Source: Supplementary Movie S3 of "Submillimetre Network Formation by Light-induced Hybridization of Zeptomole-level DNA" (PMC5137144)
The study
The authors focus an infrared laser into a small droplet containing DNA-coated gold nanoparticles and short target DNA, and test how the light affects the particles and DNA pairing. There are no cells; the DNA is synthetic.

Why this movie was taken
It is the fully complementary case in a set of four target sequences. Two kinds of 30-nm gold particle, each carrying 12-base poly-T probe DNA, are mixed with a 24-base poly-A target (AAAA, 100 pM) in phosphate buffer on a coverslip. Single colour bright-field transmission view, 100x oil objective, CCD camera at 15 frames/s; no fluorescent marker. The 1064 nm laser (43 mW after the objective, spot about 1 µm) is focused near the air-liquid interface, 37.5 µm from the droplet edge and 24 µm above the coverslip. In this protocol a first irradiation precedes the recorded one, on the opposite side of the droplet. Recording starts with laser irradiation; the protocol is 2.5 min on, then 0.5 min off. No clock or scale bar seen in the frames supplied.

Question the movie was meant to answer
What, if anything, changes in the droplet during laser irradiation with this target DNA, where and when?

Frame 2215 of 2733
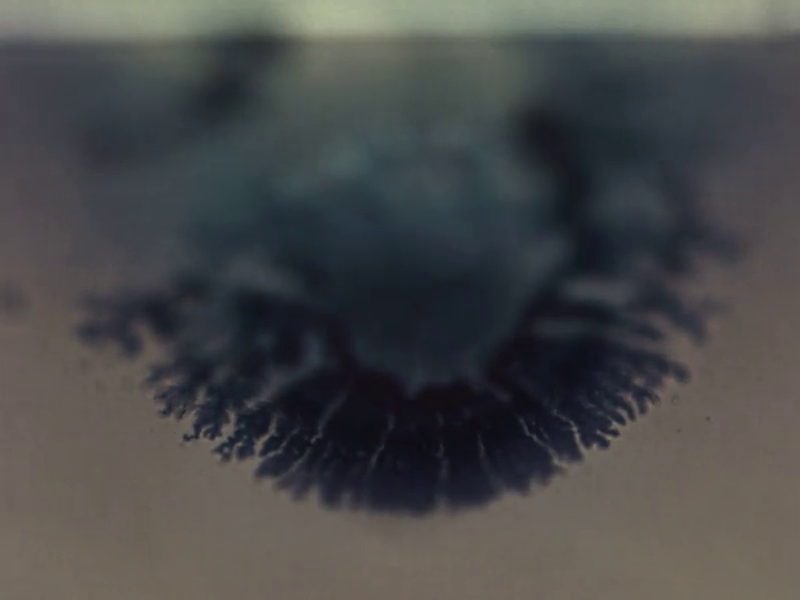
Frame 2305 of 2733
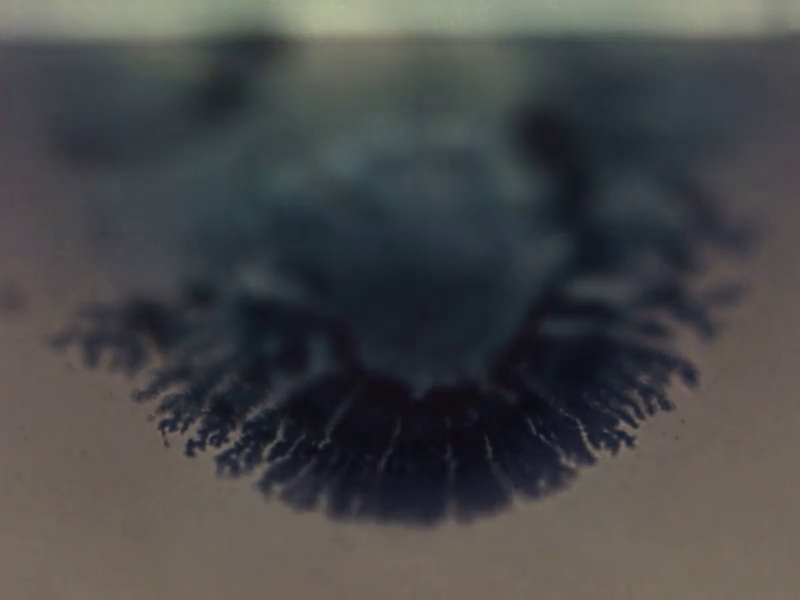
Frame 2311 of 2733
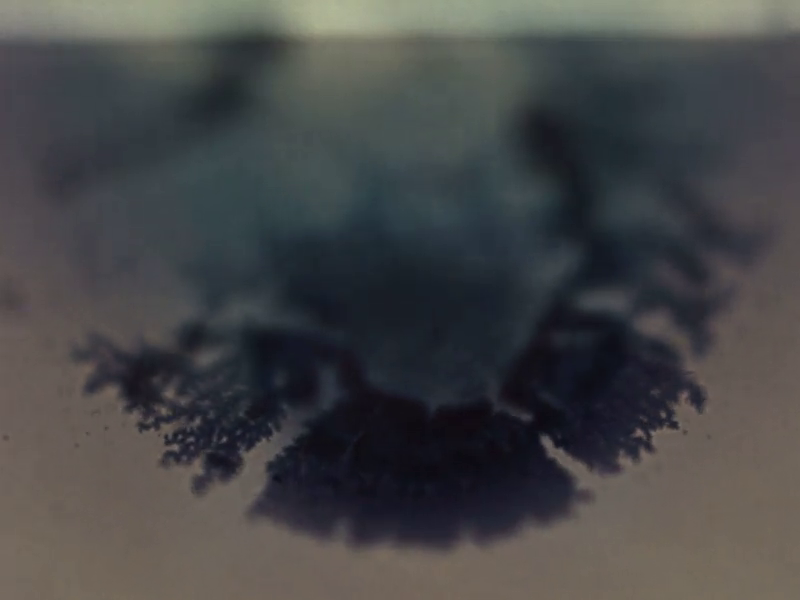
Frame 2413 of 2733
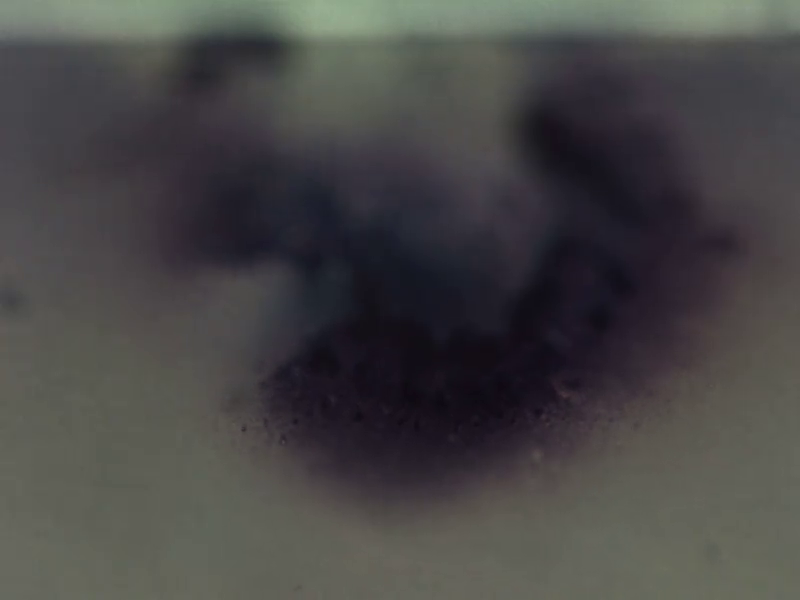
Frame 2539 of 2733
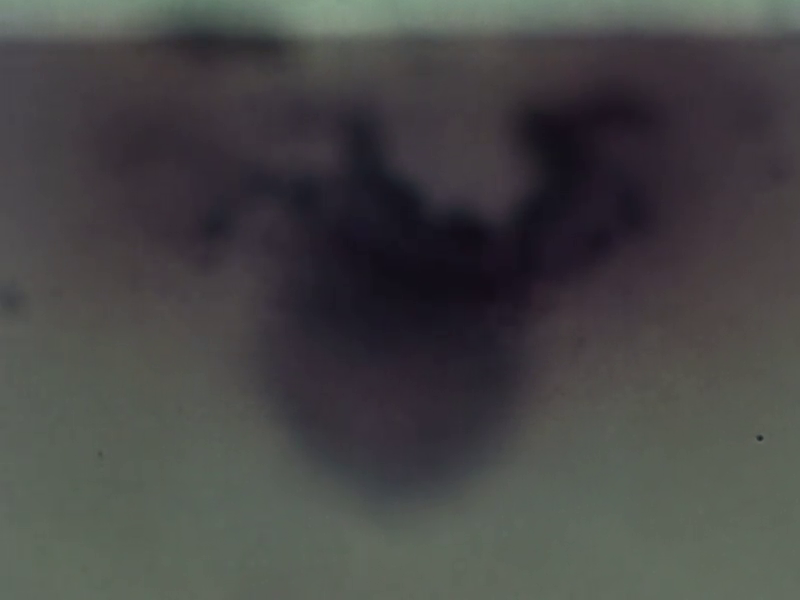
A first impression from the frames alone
The laser-built outer assembly falls apart in two stages when the light apparently goes off. Seen: by frame 2311 the pieces have jumped, but they still have crisp edges. They remain crisp at frame 2341, about 2 s later. By frame 2413 the edges have become a granular, weakly coupled halo, and by 2497 the lobes are gone. The notes measured nearly constant mid-visible absorption with about 30% less long-wavelength absorption, so packed gold loosens rather than leaves. Known: cooling should stabilise A·T duplexes, so loosening on cooling is the opposite of DNA melting. Inference: the outer gold was held by something the light maintained. Flow compaction or optical force would end almost at once. The delay of seconds would also suit a diffusing factor, for example buffer salt concentrated by local evaporation that screens the particles and then dilutes back. Light-dependent cohesion in the fully complementary case is unexpected if pairing is the glue.

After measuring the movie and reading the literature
Laser-built DNA-gold fan dissolves as light stops
About when the laser is due to stop, blue packed gold turns purple in all four movies (one per target DNA, including one that cannot pair), and the sharp-edged fans built in three of them lose their edges within ten seconds; why is untested.

Two limits come first. There is one recording per target and no laser log, and no non-binding target built a sharp fan, so what holds the gold is untested.

DNA-coated gold is red when apart and blue when packed. Here a laser gathers it into a blue fan, which the paper reads as a network tied by matching DNA.

The fan does come apart. The scene is still to frame 2306 (153.7 s), then jumps in one sampled interval and drifts at a few micrometres per second. Red-to-green absorption falls from 1.19 to 0.87 by frame 2411, while total green absorption holds: the gold loosens before it leaves. Ten seconds on, 9 of 9 sharp sectors had lost over half their edge gradient and turned purple. The same held for 10 of 10 in AATT and 4 of 4 in TATA. In the non-binding TTTT movie, 3 of 3 boxes of a thin blue cloud turned purple. Seven-second windows during irradiation never fell by more than 0.04 (0.10 in TTTT), against 0.37-0.47 (0.17-0.28) at the event. Droplet-edge sharpness and background controls speak against defocus and white balance.

Several results narrow the first reading. There is no clean wait: colour moves within about half a second; only the outline stays crisp for about 2 s. The dense area is larger at 10 s than before and about half at 27 s, so material has not simply gone. Final thin-pixel colour stays short of dispersed gold. TTTT has no jump, and its coral drifted in from outside and stays.

Cooling should strengthen duplexes, and published DNA-gold aggregates disperse on heating (PMC11240255). Target is scarce, about 1 per 20 particles if 100 pM is the stock. With the TTTT cloud, this makes target pairing an unlikely main glue for the loosening gold (0.65). Against that, without laser 1 uM target makes clusters only with AAAA (Fig. S2), AAAA grows most under light, and AATT and TATA may pair partly. Pairing may build the core.

Crowding by flow, salt concentrated by evaporation, heat-dependent attraction and sparse duplexes remain open, none above about one in four.

The figures stop at 150 s and the text does not discuss laser-off after the recorded irradiation. Light-maintained assemblies are known; this is a new case bearing on a hybridization claim. The decisive test is repeated on-off cycles with a non-binding target driven to build a fan, at varied salt, in sealed and open drops, with laser log and focal stacks.

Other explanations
Probabilities for the main cause.
1. Flow or optical crowding alone (0.25). For: instant jump, colour change within 0.67 s. Against: fingers sharp for about 2 s; residual flow weakens this.
2. Salt concentrated by evaporation, then diluting (0.2). For: salt needs seconds to diffuse 50-100 um; bright band beyond the droplet edge, perhaps condensate, fades after the event. Against: sub-second colour onset; salt not measured.
3. Heat-dependent attraction other than pairing (0.2). For: fast onset; heat over 40 um leaves in about 10 ms. Against: no temperature data; later seconds would have to be particle escape.
4. Sparse or partial duplexes, held in place by crowding and breaking when it stops (0.25). For: few targets per particle, partial pairing possible in AATT and TATA, dense remnants. Against: TTTT cloud loosens too.
5. Duplexes melting because the light stops (0.03). Against: cooling stabilises duplexes.
6. Defocus or white balance explaining it all (0.04). Against: sham, background and edge controls.
7. Other (0.03).

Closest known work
NEAREST OPENED: PMC11240255 (passages): DNA-gold aggregates absorb near-infrared light, are redispersed by heating and assemble on cooling. Same material and light-controlled reversibility; opposite sign, as duplex glue should behave. LEFT AS NEW: loosening when the light stops, at a droplet edge, in 4 of 4 target movies.
PMC5137144 (source, opened): same recordings, growth only.
PMC11614098 (opened, passages): 200-nm gold-silica swarms larger than a 1064 nm focus, called transient and reconfigurable; no DNA, and no colour reversal in the passages read.
PMC11877512 (opened, passages): same group's light-induced "dissipative structure" of DNA probe particles; imaged after irradiation, no laser-off dissolution in the passages read.
PMC12395481 (not opened, abstract): local heating dissolves DNA-gold crystals; opposite sign.
PMC10092608 (not opened, abstract): salt-induced non-crosslinking aggregation of DNA-gold; candidate mechanism, no laser.

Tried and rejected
White balance as cause of the colour change: rejected (per-frame background, TTTT background nearly flat, sham windows). Whole-image defocus: unlikely. Clean two-stage delay: rejected, colour moves within the first second. "Most gold has left by 10 s": rejected, dense area is larger at 10 s than before. Complete separation into single particles: not shown. Automatic radial edge fits failed; fixed-line fits are order of magnitude only. Radial flow returned nan; only speed is used. Dissolution order against pairing strength: 50% edge loss at 3.3 s AAAA, 3.3 s AATT, 2.0 s TATA, confounded by size. The TTTT left-arm box reddens from 1.16 to 0.94 before the event as the coral drifts in, so it was not counted. Edge dust contrast was too weak as a control.

